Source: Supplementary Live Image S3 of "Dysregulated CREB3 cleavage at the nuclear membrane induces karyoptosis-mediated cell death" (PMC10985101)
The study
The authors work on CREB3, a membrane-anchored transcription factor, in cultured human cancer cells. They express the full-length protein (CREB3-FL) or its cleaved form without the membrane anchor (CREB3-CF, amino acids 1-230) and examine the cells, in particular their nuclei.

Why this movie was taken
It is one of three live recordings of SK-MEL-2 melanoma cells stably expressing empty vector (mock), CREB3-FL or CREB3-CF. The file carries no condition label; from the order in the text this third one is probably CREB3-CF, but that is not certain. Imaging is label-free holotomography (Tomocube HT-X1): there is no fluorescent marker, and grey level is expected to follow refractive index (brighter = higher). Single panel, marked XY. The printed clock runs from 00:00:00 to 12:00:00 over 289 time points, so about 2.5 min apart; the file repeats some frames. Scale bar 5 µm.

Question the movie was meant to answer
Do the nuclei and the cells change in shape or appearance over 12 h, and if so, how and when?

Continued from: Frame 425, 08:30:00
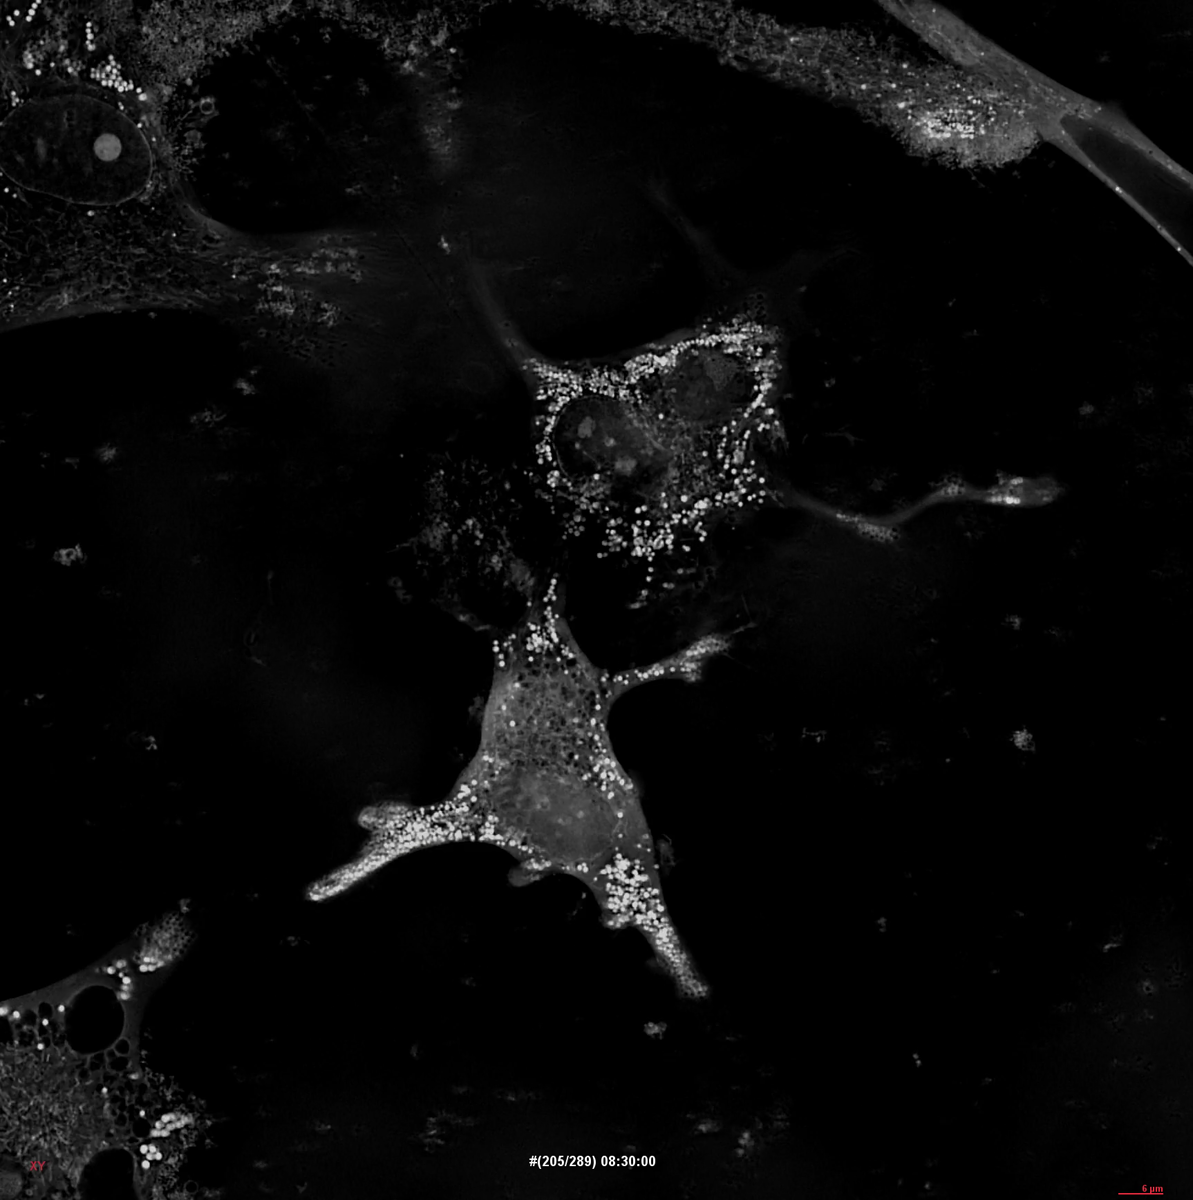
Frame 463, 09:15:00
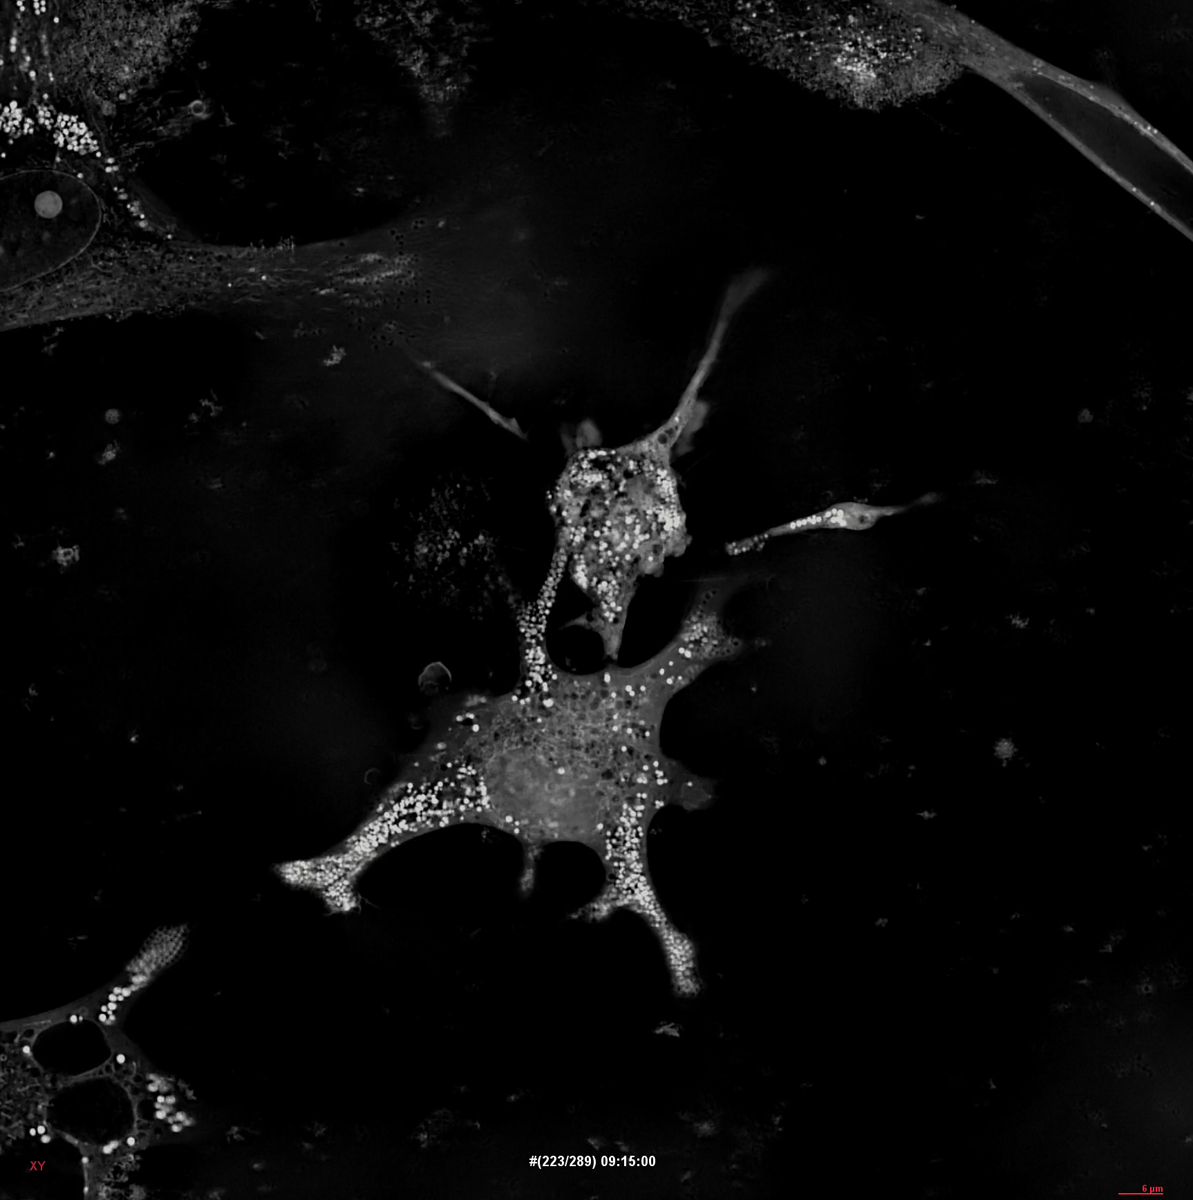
The two-lobed cell now pulls in its spread body, the second such collapse in this field. From about 08:35 it narrows from about 34 to 18 µm, mostly by 09:00, slower than the central cell's collapse, and its interior brightens as dry mass packs into a thicker or denser body. Actomyosin contraction with failing adhesion probably drives this. Two arms are left behind and look cut off from the body by 09:00, perhaps through severed or out-of-plane necks. A third, toward the upper right, thickens and holds.

Both nuclear profiles stay visible through 08:45, then become hazy and untraceable by 09:15 under crowded granules, so breakdown is not shown. Pale blebs now edge the body. This resembles the early course of the cell that died, but no contents have leaked.

A granule-filled strand joins it to the lower-left cell from about 08:45, and its tapering lower end touches that cell's surface by 09:07. They probably adhere; fusion or granule transfer is not shown. The lower-left cell instead widens, broadens its side arm and keeps its oval nucleus. The upper-left nucleus stays intact as it moves roughly 10 µm into line with its long lamella.

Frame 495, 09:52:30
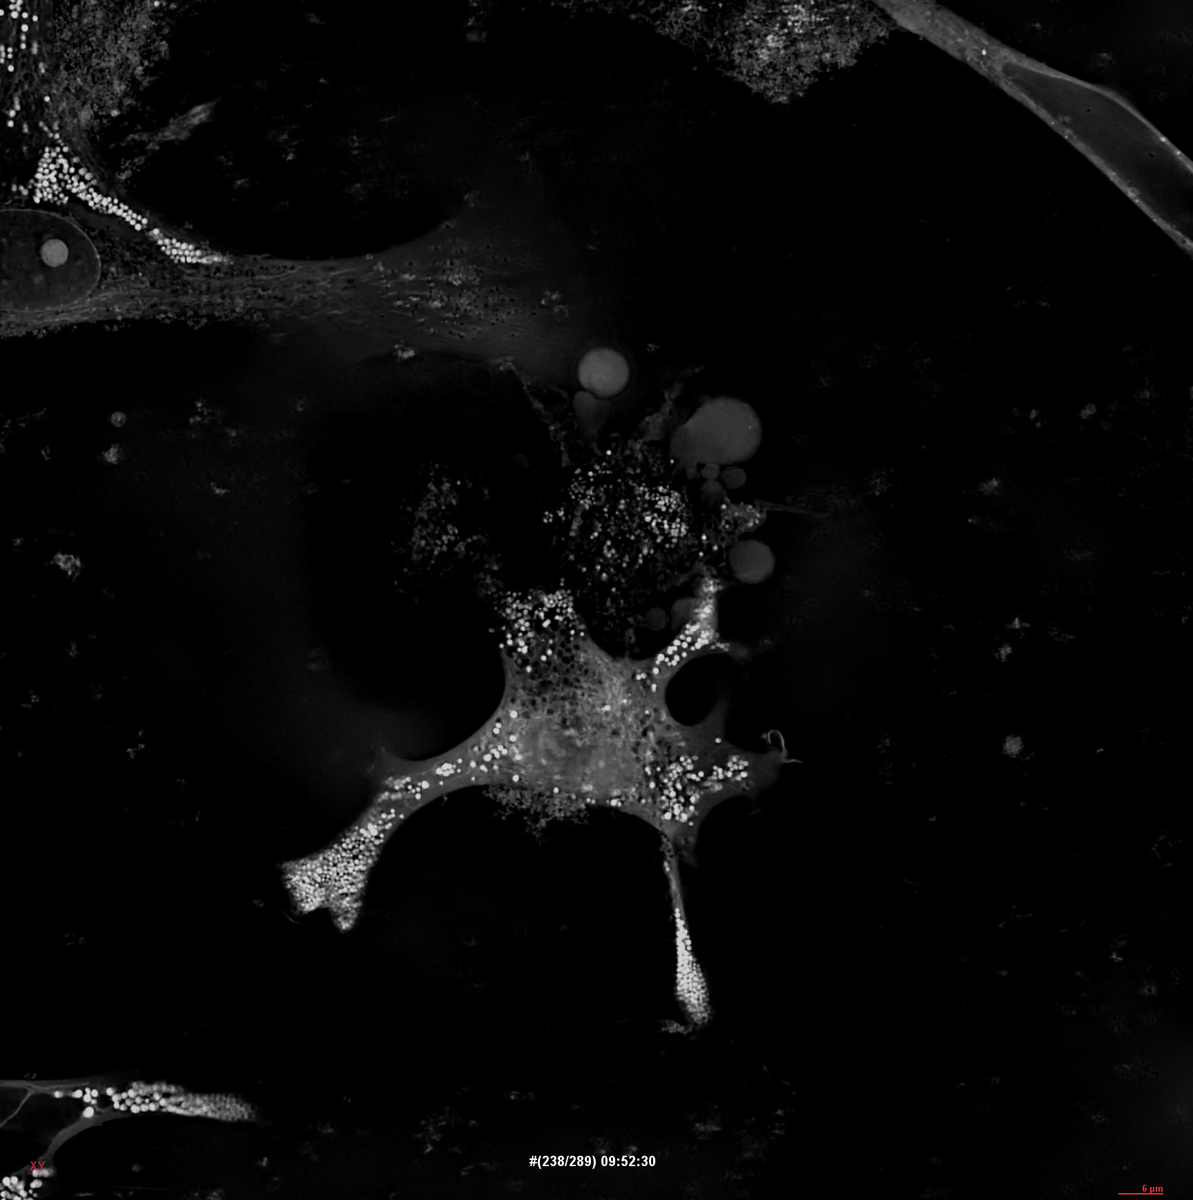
The two-lobed cell dies, the second death in this field. Its body keeps shrinking as pale blebs grow around it, but its interior dims from about 09:15, so it is probably already losing solute. At 09:47 it suddenly swells, its profile about a third larger with a smooth pale rim, and by 09:50 its high-index interior is gone, leaving scattered granules and smooth balloons up to about 12 µm wide. As in the central cell, shrinkage and blebbing precede brief swelling and membrane rupture, which fits apoptosis turning to secondary necrosis, though other lytic death is possible. Onset of contraction to lysis takes about 75 min, against roughly 90 min before. No nucleus is traceable in the remains. Without controls, CREB3 toxicity cannot be separated from imaging stress.

One arm that looked severed shortens into a granule-bearing bead, which reappears against the body by 09:47, so it probably stayed tethered out of plane.

The lower-left cell survives. The shared strand shortens into its shoulder and keeps its granules, so it was probably that cell's own process. A new side lobe fills with granules while the lower arm thins sharply after 09:40, its tip nearly fixed. Its nucleus grows hazier; the upper-left nucleus stays intact.

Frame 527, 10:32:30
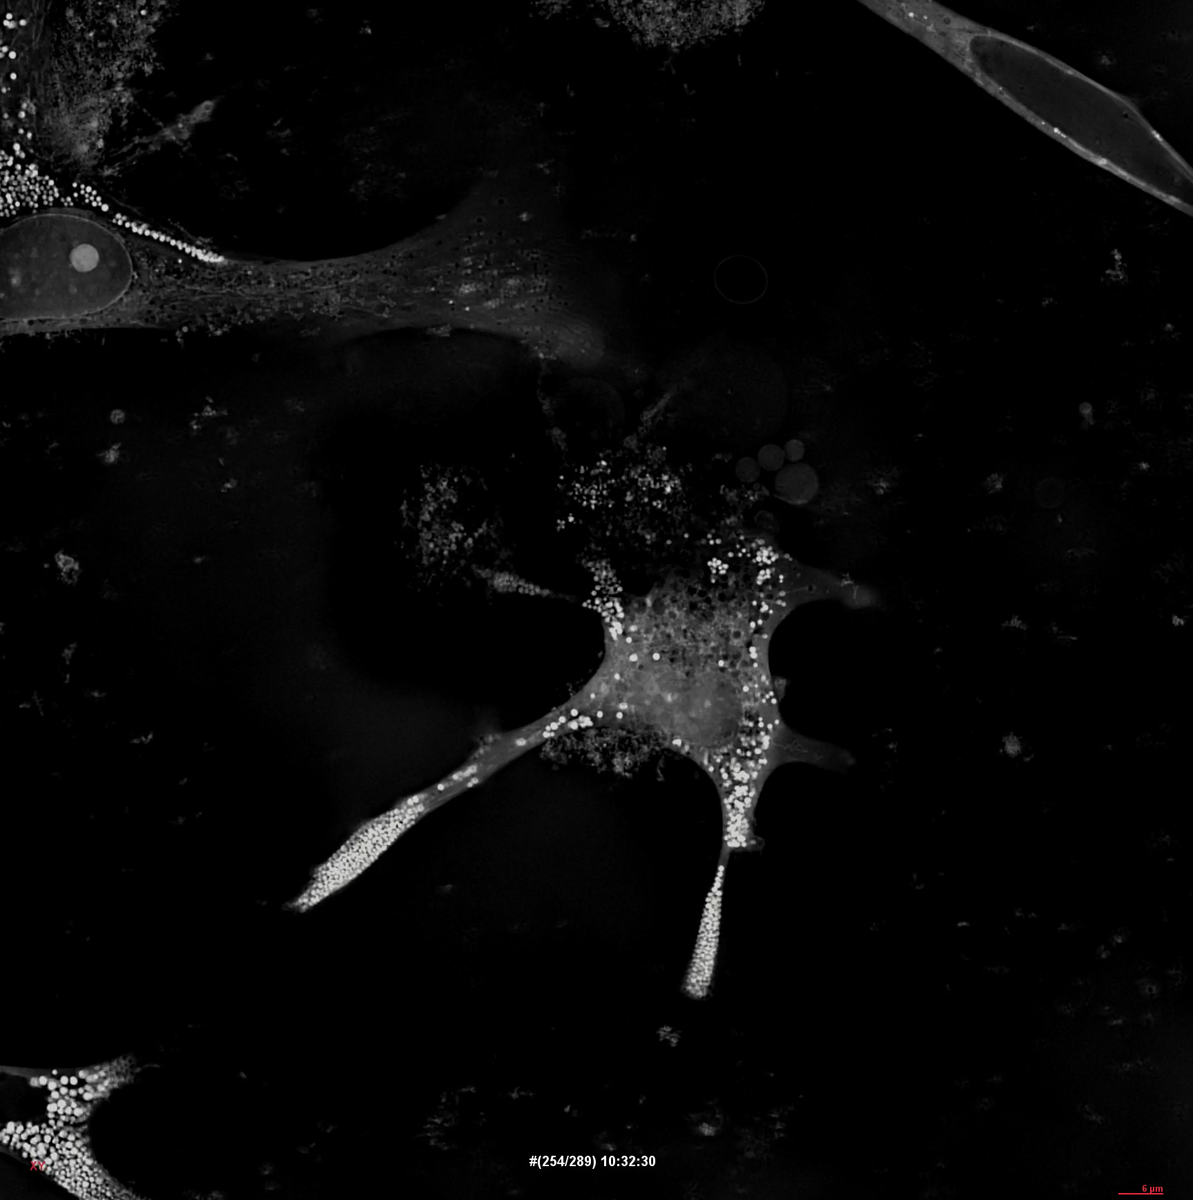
The lower-left cell survives and drags itself away from its longest arm, along the remains of its dead neighbours. It closes the gap between its upper arm and side lobe by 10:12, building one broad flank from which two granule-sparse projections extend. The body and hazy nucleus advance roughly 16 µm that way. The longest arm's tip stays nearly fixed while its fan narrows to a spindle, as expected when forward traction stretches an anchored rear. The lower arm refills with granules by 10:07, then pinches at its neck by 10:20, so transport along it is intermittent. The opposite shoulder draws out a granule-bearing strand toward the first remains, probably through adhesion.

The newer remains' largest balloons swell and fade to faint rims, suggesting water entry and protein loss through leaky membranes; the first cell's balloons may have faded similarly.

The upper-left nucleus shifts about 3 µm, intact, as its lamella reaches the remains. The upper-right cell holds a smooth, spindle-shaped compartment, probably a stretched nucleus, though no nucleoli show.

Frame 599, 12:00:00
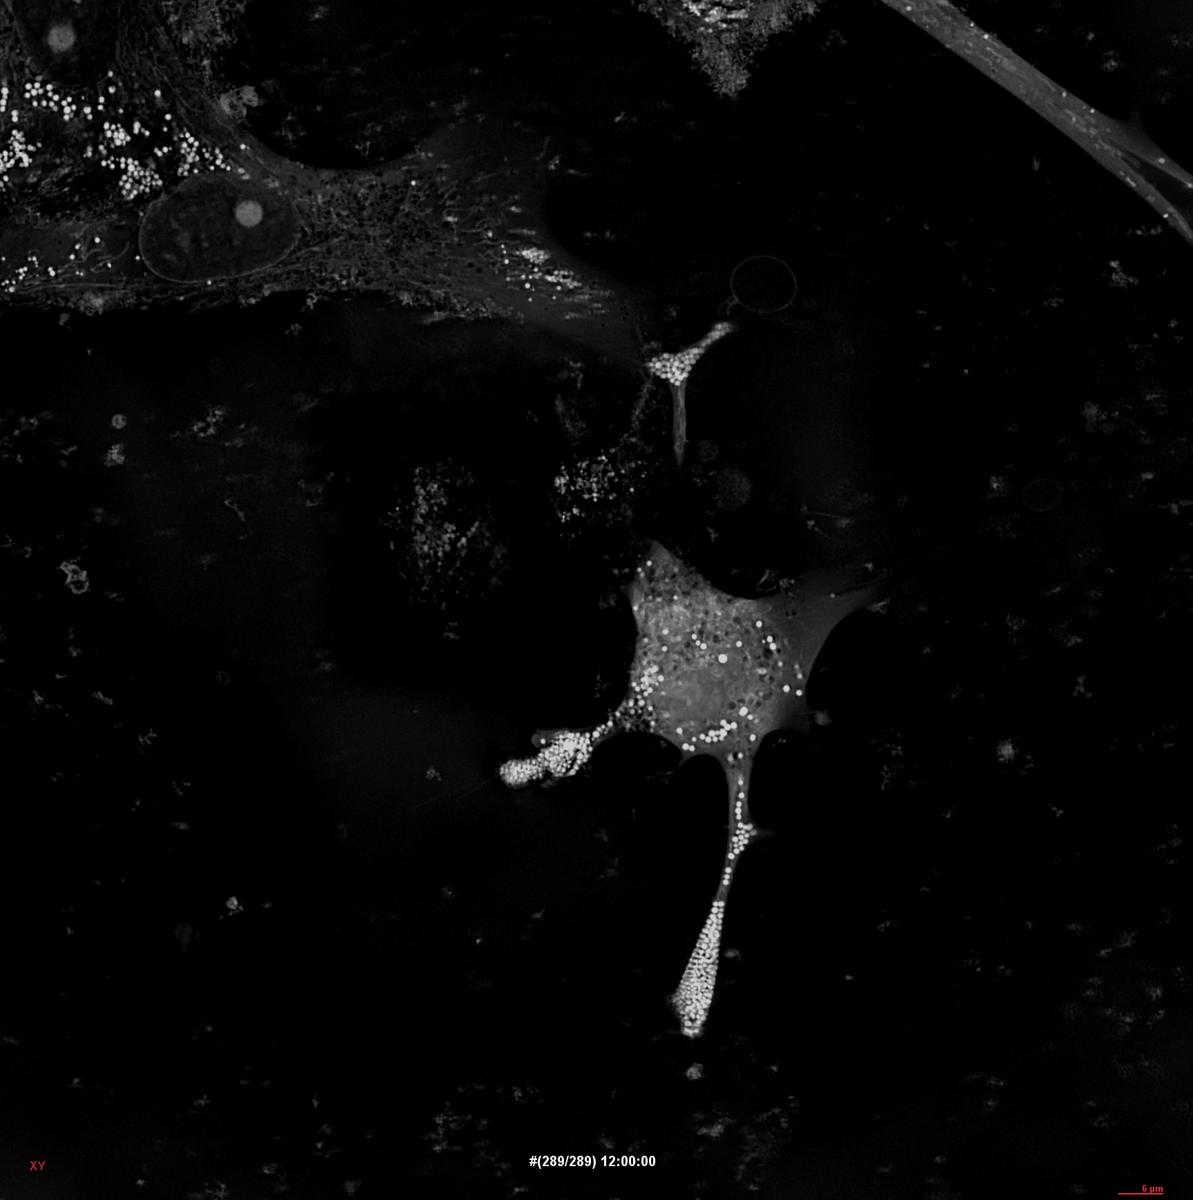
The surviving lower-left cell advances, then loses its grip at front and rear. It pushes a granule-bearing lobe past the remains until about 11:00, stretching into a spindle, but the lobe forks and thins into stalks by 11:30 as the body falls back and rounds. By 12:00 the front's Y-shaped tip looks cut off, perhaps through a severed or out-of-plane neck. The longest arm's tip slips roughly 12 µm by 11:15, holds until 11:57, then recoils nearly 20 µm into a crumpled club by 12:00, as expected when adhesions fail under contraction. The lower arm holds, and a faint lamella spreads from the opposite flank, with only a few small, short-lived rounded knobs, so this is not yet the collapse that preceded both deaths. Its nucleus cannot be traced.

The upper-left cell migrates, carrying its oval, enveloped nucleus about 23 µm behind a broad lamella, mostly after 10:50; another nuclear profile appears beyond it.

Over 12 h, traceable nuclei move, rotate and deform without visible fragmentation, while two cells round up and lyse. Attributing either to CREB3 needs the controls.

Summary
These melanoma cells move by extending protrusions against adhesions, then hauling in their rear, probably by actomyosin contraction. From 00:00 to 02:25, the lower-left and central cells retract long granule-filled tails and respread elsewhere. The nuclei follow: the upper-right one turns by roughly 90° between about 01:25 and 02:25, its nucleoli keeping their spacing.

The central cell collapses between 03:35 and 03:37, rounds and densifies by 04:25, then abruptly swells at 05:05 and has lost its contents by 05:07. The two-lobed cell follows a similar course: it contracts from 08:35, mostly by 09:00, blebs, swells at 09:47 and lyses by 09:50. Shrinkage and blebbing before swelling and rupture suggest apoptosis with secondary necrosis, without proving it.

The lower-left cell survives, repeatedly switching fronts while old anchors stretch and snap in (by 07:17, 08:00 and 12:00). By 12:00 it is compact but intact. The upper-left cell's nucleus moves about 20 µm in one direction (07:52–10:07), then turns and moves about 23 µm along its lamella, intact throughout. CREB3 itself is never visible, so no step can be assigned to it.

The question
The movie answers partly. Cell shape clearly changes: tails retract throughout, and two cells round up and lyse (compare 01:50 with 04:25 and 05:07; 08:30 with 09:15 and 09:52). Nuclei shift, turn and change profile, but traceable ones keep their envelopes and nucleoli (upper-right, 00:00–04:25; upper-left, 07:52–12:00). Much of their apparent change may be rotation, tension or focal plane. The two-lobed profile is present from 00:00, so its origin was not filmed; its two parts touch until about 04:47, then separate and turn within the cell. Overexpressed cleaved CREB3 has been proposed elsewhere to rupture the nuclear envelope, a death called karyoptosis (PMC12652670), but no rupture or expelled nuclear material is seen here before the collapses. Nuclei of the dying cells become untraceable by 03:40 and by 09:15, so the decisive nuclear events are hidden. In frames sampled from the two sister recordings, whose conditions are also unlabelled, most nuclei are smooth ovals, and cells round into dense bodies there too. Rounding alone is therefore not special to this movie; the mottled and two-lobed nuclei might be. With few cells and no confirmed condition, a CREB3 effect cannot be judged.

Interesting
1. The upper-right nucleus rotates nearly rigidly by about 90°, then travels about 14 µm while swinging slightly back (01:25–03:22). Separate cytoskeletal forces may drive the two movements. The motion is fairly certain, the mechanism a guess. Test by tracking nucleoli in 3D after dynein, actin or LINC-complex disruption.

2. Two cells shrink, bleb, briefly swell and rupture within about 75–90 min of the start of collapse. This could be a shared death programme, or stress from imaging. The sequence is clear, the type of death uncertain. Test with caspase-3, nuclear-envelope and membrane-permeability reporters, caspase, gasdermin or NINJ1 inhibition, and lower light dose across all three lines.

3. Granules pack densely into process ends (00:00, 07:52, 12:00), even where shafts are nearly empty. Transport and tip capture, or squeezing during retraction, could do this. The pattern is clear, but granule identity is unknown. Test with PMEL or TYRP1 against a lipid-droplet dye, then perturb kinesin, myosin Va or contractility.

